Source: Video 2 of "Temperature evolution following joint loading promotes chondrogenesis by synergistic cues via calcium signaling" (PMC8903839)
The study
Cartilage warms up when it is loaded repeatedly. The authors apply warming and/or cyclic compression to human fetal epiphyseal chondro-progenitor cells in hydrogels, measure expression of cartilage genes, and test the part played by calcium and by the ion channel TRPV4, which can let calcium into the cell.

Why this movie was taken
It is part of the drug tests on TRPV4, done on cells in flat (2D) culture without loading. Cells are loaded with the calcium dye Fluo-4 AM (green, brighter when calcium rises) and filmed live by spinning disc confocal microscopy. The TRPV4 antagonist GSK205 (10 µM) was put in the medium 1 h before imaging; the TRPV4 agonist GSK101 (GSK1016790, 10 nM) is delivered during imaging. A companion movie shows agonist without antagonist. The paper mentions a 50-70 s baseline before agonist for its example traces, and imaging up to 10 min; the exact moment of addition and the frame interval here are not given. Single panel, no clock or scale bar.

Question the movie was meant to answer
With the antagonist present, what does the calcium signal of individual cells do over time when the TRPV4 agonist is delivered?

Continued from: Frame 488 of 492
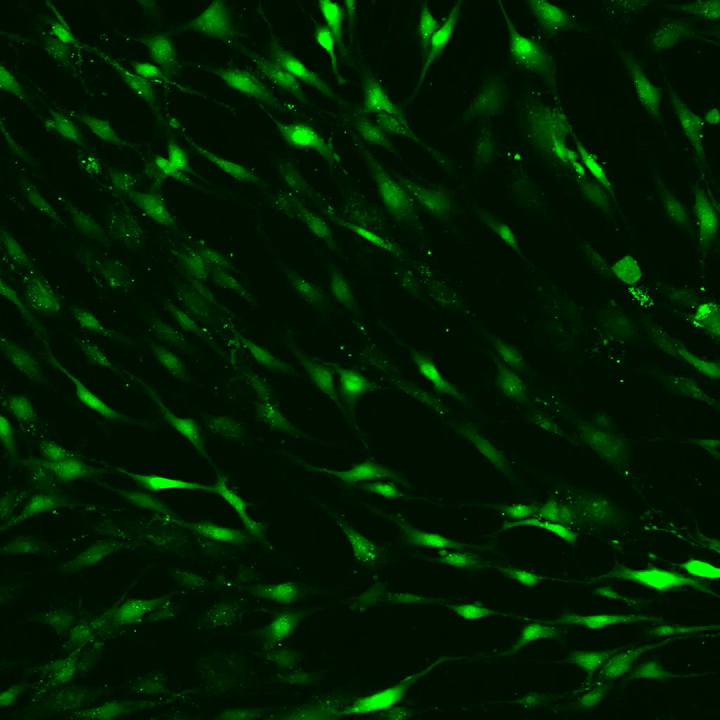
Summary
These progenitors keep cytosolic calcium low by balancing entry and leak against plasma membrane extrusion and store uptake. TRPV4 is one entry route, which GSK101 should open and GSK205 oppose. Most cells stayed near resting Fluo-4 with unchanged shape, fading slowly by about 12% over the movie, while scattered cells signalled separately throughout. By frame 62 at least five were rising: a lower-right cell that stayed near saturation, a centre-left cell, one near the upper right edge, the thin spindle cell above the centre and the broad upper-left cell. The last four peaked between about frames 90 and 150 and largely recovered by 250. Slower rises followed in one of an upper-left touching pair, a small lower-right cell, a broad top-edge cell and a top right corner cell; the last peaked near 377. The thin spindle cell rose again from about 300 to 355. A right-edge cell peaked near 348 and recovered by about 400. A bottom-edge cell peaked near 434, and a broad upper cell was still climbing at the end. If the movie spans 10 min, events lasted from under one to several minutes. Supply probably exceeded clearance, then waned; its source is unknown.

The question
With GSK205 present, individual cells mostly show flat calcium signals; a minority show slow, unsynchronised rises, usually reversible. About a fifth of cells (37 of 185) rose by 20% or more at any time, with onsets spread throughout. In the agonist-alone companion, about 85% did (164 of 192), mostly in a staggered burst between about frames 250 and 370, many with repeated peaks. No such burst occurs here (compare frames 1, 194, 312 and 488). The contrast strongly fits block of the TRPV4 response. Residual events may be spontaneous, since several began within the first 62 frames, or partial escape: 20 µM GSK205 reduced, but did not abolish, the response to 10 nM GSK101 in stem-cell-derived chondrocytes (PMC9949800). Agonist arrival is not marked. A field-wide disturbance between frames 70 and 71 may reflect delivery, but that is a guess. Antagonist-alone and vehicle controls would separate spontaneous activity from escape.

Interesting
1. Calcium events mostly stay private even where cells touch. This could mean weak functional gap-junction coupling or little paracrine ATP signalling. Moderately sure of the pattern, unsure of the cause. Test: uncage IP3 in one cell, measure dye transfer, and add apyrase or a gap-junction blocker.

2. Residual events are slow. Clear peaks last a median of about 73 frames at half height, against about 29 in the agonist-alone movie, where many cells oscillate. The antagonist may leave a different calcium source, such as store release with store-operated entry, rather than a weakened TRPV4 response. Fairly sure of the difference if frame intervals match, not of the mechanism. Test: remove external calcium, empty stores with thapsigargin, or block store-operated entry, with known frame timing.

3. One lower-right cell brightens until about frame 62 and stays high to the end without rounding up; its late slight dimming is no more than the general fading. It may hold a sustained calcium load, perhaps from poor extrusion or early damage. Saturation makes this uncertain, though its initial rise is clear. Test: a ratiometric, lower-affinity indicator at reduced gain with a viability dye, then follow the cell's fate.

